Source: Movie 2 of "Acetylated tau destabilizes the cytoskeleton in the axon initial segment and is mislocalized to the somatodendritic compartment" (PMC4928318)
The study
The authors ask whether tau acetylated at lysines 274 and 281 affects the cytoskeleton of the axon initial segment (AIS) and the distribution of tau between the axon and the somatodendritic compartment. They use human brain samples, transgenic mice and cultured neurons.

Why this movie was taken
It follows tau within one live primary rat hippocampal neuron, transfected at 6-8 days in vitro with mEOS2-tauK274/281Q (tauKQ, lysine-to-glutamine changes that mimic acetylation). mEOS2 turns red on 405-nm illumination. A ~30 µm length of axon, ~30 µm from the cell body, was converted; the text also calls this a segment of the AIS. Only the red, converted tau is shown, in greyscale, so brightness reports where that tau is. Single panel, spinning-disk confocal, no drug treatment mentioned. Images every 30 s for 25 min after conversion (50 frames). Movie 1 is the wild-type tau counterpart. The caption mentions a dashed circle marking the cell body and a 10 µm scale bar; neither is visible in the frames checked, and no clock is printed.

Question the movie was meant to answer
How does the converted tau redistribute over time, if at all, toward the cell body and along the axon?

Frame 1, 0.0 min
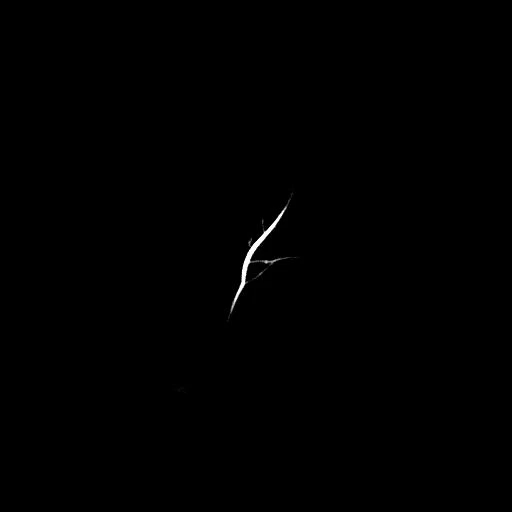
The axon of this hippocampal neuron holds a marked pool of tauKQ just converted in its proximal stretch, and the experiment asks where that pool goes. Tau binds axonal microtubules, but work in other neurons shows that each binding is brief, so tau alternates between the lattice and free diffusion in the cytoplasm. The AIS, with its ankyrin-G and spectrin scaffold and bundled microtubules, is thought to hinder tau's return to the cell body and so help keep it axonal. Lysines 274 and 281 lie in the microtubule-binding repeats; replacing them with glutamine removes positive charge, which could loosen binding, and the study asks whether it also affects the barrier.

At this moment converted tau fills one continuous length of axon and fades toward both ends, as expected if the edges were only partly converted or some tau has already diffused outward. Thin side processes also carry it at lower levels, either converted in place or filled from the shaft; their smaller volume alone would make them dimmer. The cell body is essentially dark. A barely detectable patch beyond one end of the segment might belong to it, but this frame cannot settle that. The shaft is saturated, so early losses there could go unseen.

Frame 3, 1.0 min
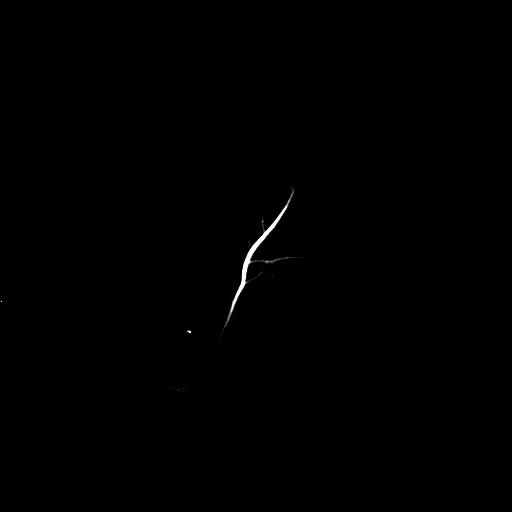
Converted tauKQ is spreading out of the marked segment in both directions. Over two successive half-minute steps the dim tail lengthens at each end, by a few micrometres if the original segment is about 30 µm. Outward movement from both ends fits diffusion between brief microtubule contacts better than one-way motor transport, though bidirectional transport is not excluded. This supports the earlier suggestion that some tau had already diffused outward. The shaft remains saturated, so its losses stay hidden.

The tail advances slightly farther at the end facing the faint patch. If that patch is the cell body, tau is moving toward it but has not visibly arrived: the patch barely changes, and the isolated bright specks have no continuity with the axon.

The thin side processes are themselves moving. One short process bends and then becomes hard to see, and the slanting one no longer appears to reach its neighbour. Such quick remodelling suggests actin-driven, filopodium-like protrusions, so their dimming need not mean tau left them.

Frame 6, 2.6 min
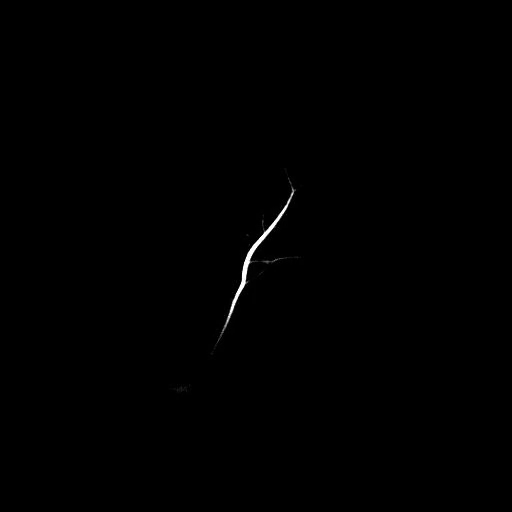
TauKQ keeps spreading from both ends of the marked segment, and diffusion still explains it best. Toward the possible cell body, the tail fills in as a smooth, declining gradient, its visible end reaching a few micrometres farther by 2.6 min. No separate packets run ahead, as might be expected if vesicle-like cargo carried the tau. At the opposite end, tau now clearly fills the thin stretch beyond the sharp bend, so the bend does not stop it.

The possible cell body is still very faint, but its signal nearly doubles over this interval, with a dark gap between it and the tail. That could be the first dilute tauKQ arriving. In the wild-type counterpart movie the cell-body patch also brightens during the first 2.5 min, so this early gain cannot show that tau has crossed the AIS.

The longest side process dims while keeping its course, which fits tau leaving it or bleaching better than remodelling. The slanting process breaks into faint pieces, and the short one leaves only a displaced speck; movement out of focus or loss of signal could explain both.

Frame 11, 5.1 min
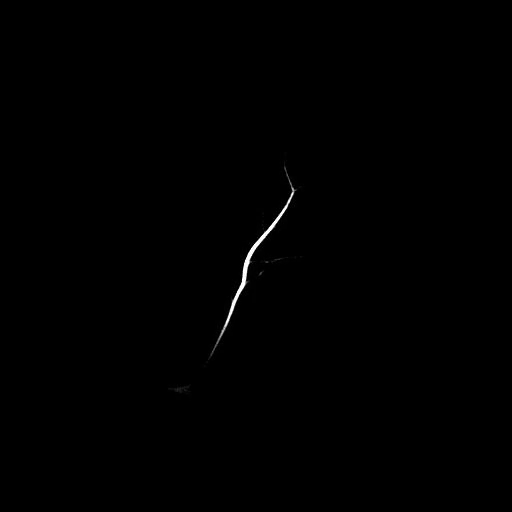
TauKQ keeps moving from the marked shaft into both neighbouring stretches of axon. Beyond the sharp bend, the thin stretch brightens and its visible end reaches roughly 3 µm farther; a faint offshoot at the bend probably carries tau too. Toward the possible cell body, the smooth gradient advances by a similar distance over 2.5 min. That slow, two-sided filling still fits diffusion slowed by microtubule binding. The saturated shaft looks slightly narrower, as expected if tau is draining from it, although bleaching could contribute; this need not mean the axon itself is thinning.

The faint patch goes on brightening, by more than half over this interval. If it is the cell body, some tauKQ may be arriving: a thick soma could show dilute tau while the thin axon between stays below detection. The persistent dark gap keeps this tentative.

The short and longest side processes dim further, while one spot on the slanting process brightens. Bleaching alone cannot explain that difference; local tau accumulation or movement into focus could.

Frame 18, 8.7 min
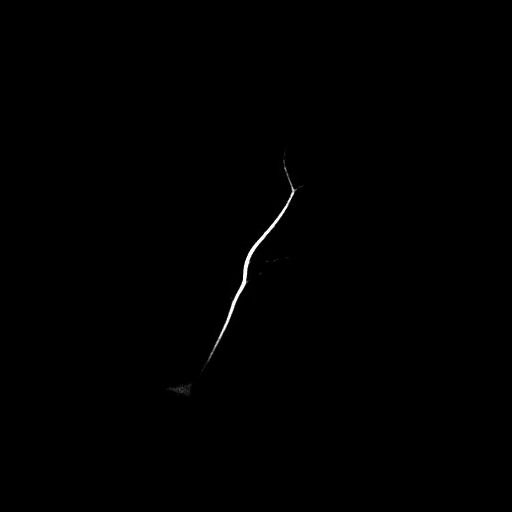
TauKQ is now probably reaching the cell body. The patch on the cell-body side brightens about two and a half times, most clearly from about 6 min, and fills out into a tapering wedge, while the axonal gradient facing it creeps 2-3 µm closer. Bleaching cannot make a region brighter, so tau entering the soma, or at least its thick near portion, is the simplest reading, and it would mean this segment does not fully block tauKQ's return. A dark gap remains, so slow stray conversion of the soma's own tau is not excluded. In the wild-type counterpart the cell-body patch fades over these same minutes, which argues against stray conversion by the imaging light and fits better retention of wild-type tau, although that is one neuron against one.

Beyond the sharp bend, tau also fills farther along the axon and into the offshoot, so the flow remains two-sided. The saturated shaft narrows further, consistent with draining into both ends.

The longest side process loses more signal. The spot on the slanting process fades, recovers briefly and fades again, which argues for focus or movement rather than the local accumulation I suggested earlier.

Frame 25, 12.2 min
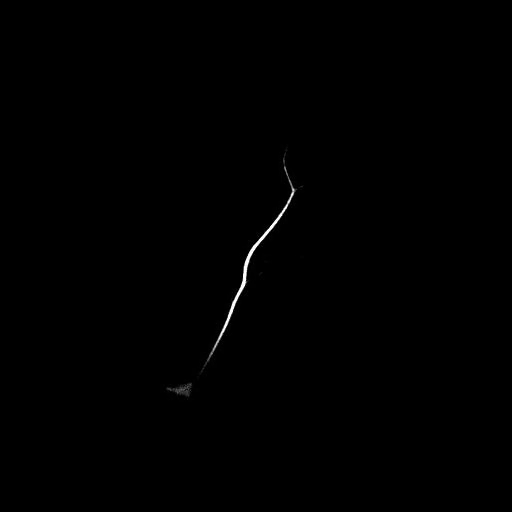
TauKQ loads into the cell-body-side compartment faster than before, even though the visible front in the axon has almost stopped. The wedge nearly doubles its signal in 3.5 min while keeping its outline, which strengthens the case for a pre-existing compartment filling with tau. The axonal gradient facing it becomes more solid near its end, but its visible limit moves 1 µm or less, barely beyond flicker. A stalled front therefore does not mean stalled flow: if the axon opens into a much larger volume, tau is diluted there, the axon's end stays dim, and a steady gradient can keep feeding the compartment. Diffusion explains this well, though slow transport is not excluded.

With the marked segment as a 30 µm ruler, the visible wedge is only about 5-6 µm long and 3 µm wide. It could be the hillock or a thick part of the soma; the display cuts dim tau to black, so a larger, dimmer soma could surround it. The dark gap still hides the route in.

Beyond the sharp bend, the thin stretch gains only slightly. The shaft keeps narrowing through tau loss, bleaching or both. The longest side process nearly vanishes and the slanting process fades to a trace, which bleaching, tau loss or focus could cause.

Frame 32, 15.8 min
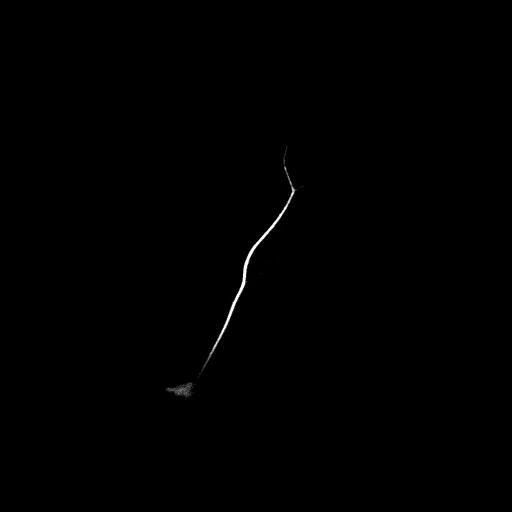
TauKQ keeps loading into the compartment on the cell-body side, now at about its fastest rate and without a new phase. The wedge gains roughly half again in signal and becomes more evenly filled, and its near corner extends toward the axon while the axonal gradient creeps to meet it. The dark gap shrinks from roughly 2 to 1 µm, a small change, but the two sides now line up as one path. That favours delivery along the axon over separate conversion of somatic tau, although the join itself is still below detection. The marked shaft loses signal over the same minutes, so the gain is not a general brightening of the neuron.

By the same rough scale, the wedge lies closer to the marked segment than the stated 30 µm. It may therefore be the hillock or a widened part of the proximal axon, so tau has not clearly been shown to enter the soma proper.

Beyond the sharp bend, the thin stretch hardly changes, which fits a balance between supply, onward spread and bleaching. The saturated shaft narrows slightly more, through tau loss, bleaching or both. The slanting process only flickers near detection, so I read nothing into it.

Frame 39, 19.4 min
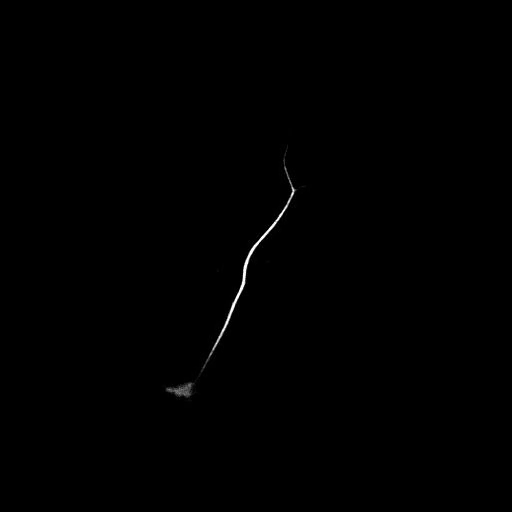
Converted tauKQ now forms a nearly continuous path from the marked axon into the compartment on the cell-body side. The axonal gradient creeps forward until its faint tip meets the near corner of the wedge. The join almost closes by 18.4 min, weakens at 18.9 and is visible at 19.4, so it sits right at the detection limit. It suggests that the wedge belongs to this axon's path and makes delivery along the axon more likely than separate conversion. The dark gap was therefore probably tau too dilute to see in a thin process, rather than a complete block.

The wedge gains about another third in signal, nearly as fast as before, and keeps its outline. Continued loading while the shaft dims fits net flow of tau from the axon into a larger volume. Whether it is hillock or soma proper remains open.

Beyond the sharp bend, the thin stretch no longer gains and may dim slightly, perhaps because bleaching or onward spread now offsets supply. The shaft narrows a little more, again through tau loss, bleaching or both.

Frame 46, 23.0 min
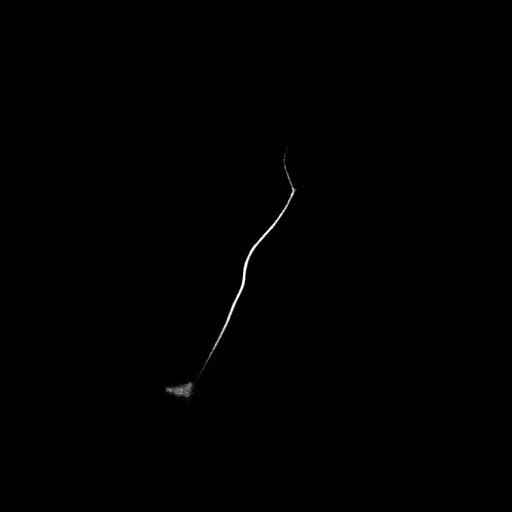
TauKQ is still accumulating in the compartment on the cell-body side, somewhat more slowly than before. The wedge keeps its outline and gains about a fifth in signal, while the marked shaft loses about a tenth and narrows further. A gain on one side during a loss on the other means that arrival still exceeds bleaching and escape in the compartment. The slower rate fits a weakening supply from the shaft, growing bleaching losses, or a concentration difference that is starting to even out.

The axonal tip already abuts the wedge, so it has no dark stretch left to advance into, and the gradient behind it begins to dim. The join flickers from frame to frame around the detection limit, but its average strength does not fall, so nothing suggests that the route is closing.

Beyond the sharp bend, the thin stretch holds nearly steady, while the axon leading up to the bend dims and the offshoot fades to a barely visible speck.

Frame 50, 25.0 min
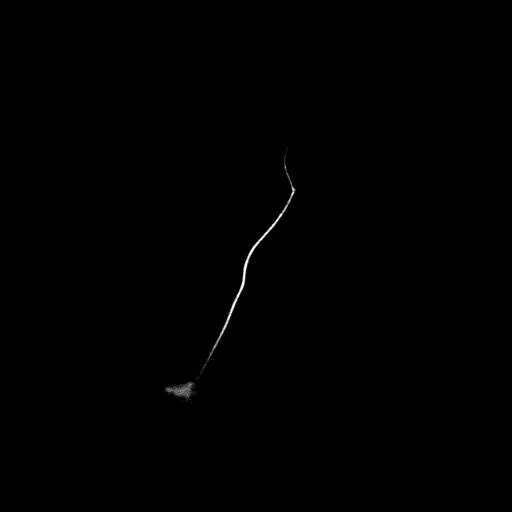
TauKQ distribution changes little over these last two minutes, although the compartment on the cell-body side still gains a few per cent, at its slowest rate since it became distinct. The axonal tip facing it holds its position, with the join still at the detection limit. The shaft narrows slightly more, its saturated core nearly gone, and the stretch beyond the bend dims. The offshoot there drops below detection in the final frame, through bleaching, tau loss or a focus shift.

Over the whole 25 min, converted tauKQ spread from both ends of the marked segment, its visible front moving quickly at first and then stalling, while the cell-body-side compartment kept loading, fastest between about 9 and 20 min. Diffusion slowed by brief microtubule binding explains this best. It suggests that the AIS in this neuron does not fully stop tauKQ from moving back, though entry into the soma proper remains unproven. Much of the pool still lies in the axon; saturation and bleaching prevent estimating the fraction that left.

In the wild-type counterpart, converted tau also spreads both ways along the axon, but its visible end stops short of the cell-body patch, which fades after the first few minutes. That contrast fits a barrier weakened by the acetylation mimic, but one neuron of each kind cannot establish it.

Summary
Tau alternates between brief microtubule binding and free diffusion, so a marked pool should spread gradually, and converted tauKQ does so here. At 0.0 min it fills one stretch of axon, fading at both ends. By 2.6 min it extends roughly 7-8 µm farther toward the presumed cell body (taking the segment as 30 µm) and about 4 µm beyond the sharp bend. The visible fronts then slow: the cell-body-side limit advances about 6 µm more by 12.2 min and little afterward. Beyond the bend, the visible end stays in place after about 12 min, well inside the field; video compression cuts it off abruptly there, so tau too dim to be shown may extend farther.

A compartment on the cell-body side, barely detectable at first, brightens throughout, clearly from about 6 min and fastest between about 9 and 20 min, and nearly joins the axonal gradient around 19.4 min. It keeps gaining, more slowly, while the axon dims and appears narrower through tau loss, bleaching or both. Slowed diffusion into a larger volume explains this best; slow bidirectional transport is not excluded.

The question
Converted tauKQ clearly redistributes in both directions along the axon, with the fronts moving mostly early. It probably also returns toward the cell body: the presumed somatic compartment gains signal through most of the movie, which bleaching cannot cause, and nearly connects with the axon at 19.4 min. The wild-type counterpart differs. There converted tau also spreads both ways along the axon, but its visible end stops several micrometres short of the cell-body patch, which brightens for about 2.5 min and then fades to a fraction of its peak. Earlier work with photoconverted wild-type tau likewise found no return flow across the AIS, and a phosphorylation-mimicking tau that did return (described in PMC4932628). The pair of movies therefore fits a barrier that holds wild-type tau better than tauKQ. One neuron of each kind cannot establish this, nor tell a weakened barrier from looser microtubule binding. Entry into the soma proper is unproven, because the missing circle leaves the compartment unidentified. Saturation prevents measuring the fraction moved.

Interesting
1. The side processes lose nearly all visible tau by 12.2 min, while the shaft stays bright. They may hold few microtubules to retain tau, retract, or simply bleach below detection. The loss of signal is certain, its cause is not. Imaging a volume marker with labelled microtubules and actin would separate these.

2. The cell-body-side compartment becomes brighter than the axonal tip facing it, and loads fastest after the axonal front has almost stopped. Greater thickness is the likeliest reason: a large volume keeps the axon's end dilute while tau flows through it. Local retention is possible; stray conversion is less likely, because the wild-type cell body fades instead of brightening. My confidence is moderate. Dividing converted tau by a volume marker, staining ankyrin-G and converting a segment farther away would test each.

3. Tau signal drops sharply in caliber or brightness at the bend, where a faint offshoot appears. This may be a branch point that divides the flow between thinner branches. My confidence is low to moderate. A volume marker would show the geometry, and local conversion on either side of the bend would test whether it slows tau exchange.

